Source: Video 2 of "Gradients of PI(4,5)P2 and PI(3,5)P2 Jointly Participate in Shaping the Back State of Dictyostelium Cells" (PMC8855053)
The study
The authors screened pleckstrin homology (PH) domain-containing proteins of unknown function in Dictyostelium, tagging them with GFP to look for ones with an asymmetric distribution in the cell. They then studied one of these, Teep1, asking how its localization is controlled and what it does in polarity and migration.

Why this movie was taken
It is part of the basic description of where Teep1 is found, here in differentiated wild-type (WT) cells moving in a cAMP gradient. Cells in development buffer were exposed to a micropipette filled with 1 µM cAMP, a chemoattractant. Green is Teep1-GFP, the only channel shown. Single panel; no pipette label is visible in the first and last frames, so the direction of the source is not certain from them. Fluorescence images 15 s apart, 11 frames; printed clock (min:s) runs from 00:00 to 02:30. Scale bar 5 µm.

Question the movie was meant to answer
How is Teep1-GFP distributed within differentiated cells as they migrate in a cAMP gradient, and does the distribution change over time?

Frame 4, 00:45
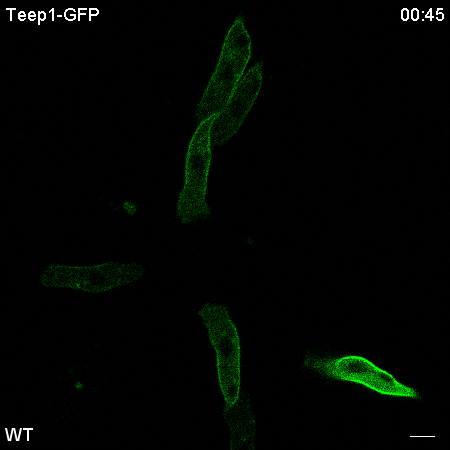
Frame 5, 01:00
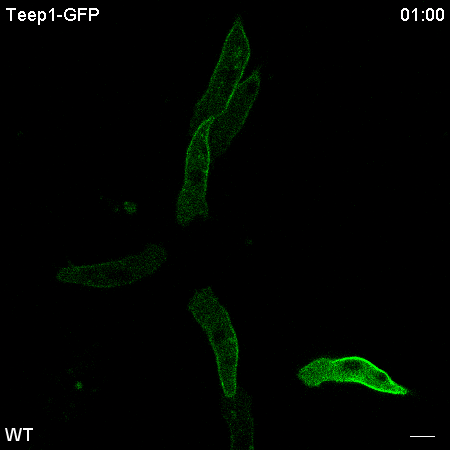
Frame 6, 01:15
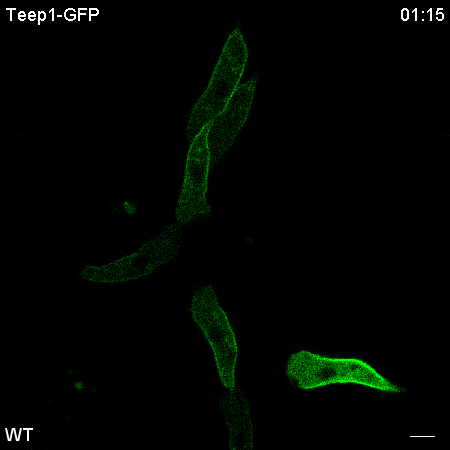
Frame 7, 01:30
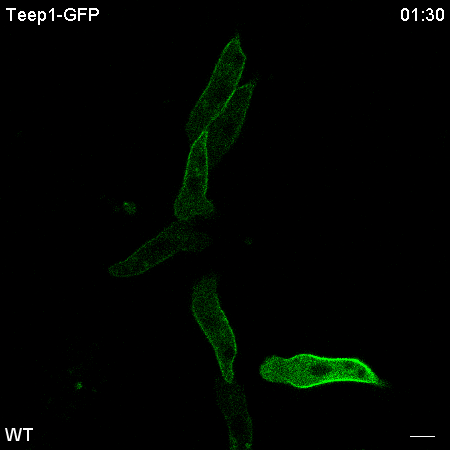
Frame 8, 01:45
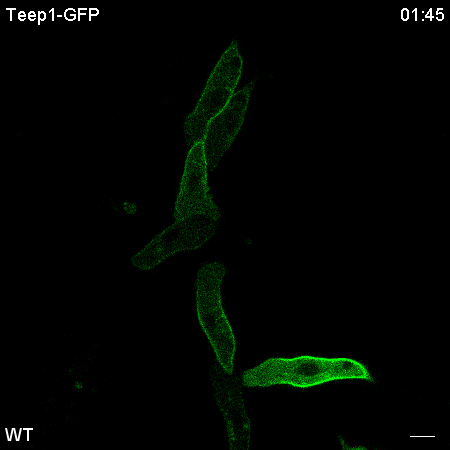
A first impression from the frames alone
Abandoned front membrane gains Teep1 nearly in place within one 15 s interval. Seen: the lobe at 01:00 is full of cytosolic Teep1-GFP and has no rim. From 01:15 to 01:45 the margins it leaves behind become brightly lined while barely moving on the substrate, and the new tip stays bare. Inference: Teep1 is probably recruited locally from the cytosol as front signalling narrows, so it would report when membrane changes from front to side identity. Forward flow of coated membrane and a change in membrane tilt remain possible contributors.

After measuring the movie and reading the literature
Old front membrane regains its rear-marker coat
In the few crawling amoebae measured, the sides of a former front lobe go from bare to coated with the rear protein Teep1 over about 15 to 45 seconds while barely moving on the glass, which fits the protein rebinding there but does not prove it.

A crawling Dictyostelium cell keeps Teep1, a protein of its sides and rear, off the advancing front. The first reader noticed that margins left behind by a front lobe become coated while hardly moving. Following fixed positions on the glass, I find this at 22 of 23 sampled positions along the two sides of the bright cell. At 18 of those 22 the edge shifts by 0.8 µm or less; at 4 it shifts 1.7-2.1 µm. Positions are neighbours in one cell, so this is one cell's behaviour, not 22 events. A dim neighbour does the same, as do one cell each in Videos 1 and 3: 4 of 4 cells measured, with several others too dim or crowded to score. Debris does not drift, and bare and coated edges are equally sharp in frames 6-7. The claimed speed is overstated: only 5 of 22 positions change within one interval, most take two, and clipping hides the end.

What causes it is untested. The border between coated and bare membrane keeps pace with the nucleus, as in any steadily polarized cell, so the movie alone cannot tell rebinding from coated membrane carried forward. Published bleaching shows membrane marks staying put on the substratum as these cells move, and in Video 3 a stalled front gains a rim from 1.18 to 3.02 times cytosol while its edge moves about 0.9 µm. Both speak against forward carriage. They do not exclude lateral spread of bound protein: lipids diffuse fast enough, and in Video 3 the rear recovers before the front. Most of the cytosolic fall in that movie accompanies the rear's recovery, with little fall (47 to 43) as the front reloads, so it is not proof of loading from the cytosol. Exchange without actin is, however, seen in Video 4. I put local rebinding from cytosol at about 65%. That falling front signalling triggers it is inference; no front sensor was imaged. Bleaching a flank, adding a membrane dye and a PIP3 or Ras sensor would decide.

The source paper states that Teep1 sits at side and rear and returns after global stimulation. Figure 1F, enlarged, seems to show more of the sides lined at 135 s than at 120 s, but the passages I read neither mention nor measure it. For PTEN, which Teep1 resembles, a coat spreading from a border into front territory is described and proposed for chemotaxing cells, and front-to-back switching by rebinding is treated as the usual view. This is a real but expected extension to another protein; what is new is its timing on lobe margins.

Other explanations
A) Lateral spread of membrane-bound Teep1 from the coated flank, about 20%. For: graded and continuous with the flank; in Video 3 the rear recovers first and the front last; lipid D 0.78 µm²/s gives roughly 5 µm in 15 s, enough. Against: needs changed affinity in the lobe as well, or the border would blur; the analogue PTEN stays bound only 1.7-4.6 s, favouring exchange. Not separable here.
B) Coated membrane carried forward with the cell, about 8%. For: border keeps pace with nucleus. Against: fixed bleach marks and rim gain in a stalled front. Outlines fixed on the glass do not exclude membrane sliding along them.
C) Tilt or focus, about 7%. For: defocus in frames 2-4, no membrane dye. Against: equally sharp bare and coated edges.
D) Drift, bleaching or clipping: rejected. Debris is fixed, gain opposes bleaching, the dim cell repeats it.

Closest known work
Nearest: PMC3199247 (opened). PTEN binding is induced at the border of a PTEN-rich area as expanding gradients, and Fig 10D proposes its border suppressing pseudopods alternately right and left in chemotaxing cells. Same: coat spreading from a border into front territory. Differs: PTEN, wave-forming cells, TIRF. Left as new: the timing for Teep1 on lobe margins of migrating cells.
PMC10689845 (opened): back proteins PTEN and CynA shuttle; the opposite sequence is 'thought to drive the switch from front to back state'. A find for Teep1 returned nothing.
PMC6203803 (opened): PIP3 shortens PTEN membrane lifetime; PTEN excluded from leading edge.
PMC5636814 (opened): bleached membrane fixed to the substratum; no back protein.
PMC8855053 (source, opened): global loss and return of Teep1.

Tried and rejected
First debris drift check used wrong boxes; repeated correctly in a check. First boundary script crashed; rerun in a check. Sector rim ratios for Videos 1 and 3 are affected by shape change and label cropping. Video 1 columns include wrong edges (e.g. frame 8 x=110), which were not used; valid readings are few: upper lobe margin at x=126 goes 65, 126, 141 in frames 5-7, but its edge shifts 12 px (about 1.3 µm) between frames 5 and 6, so this is a weaker 'in place' case. Middle-cell rows where neighbours merge were not used. An idea that Fig 1F is the bright cell rotated was tested and not supported. My earlier use of the Video 3 cytosol drop as evidence for front reloading is withdrawn. Mass balance in the main movie not attempted because of clipping.

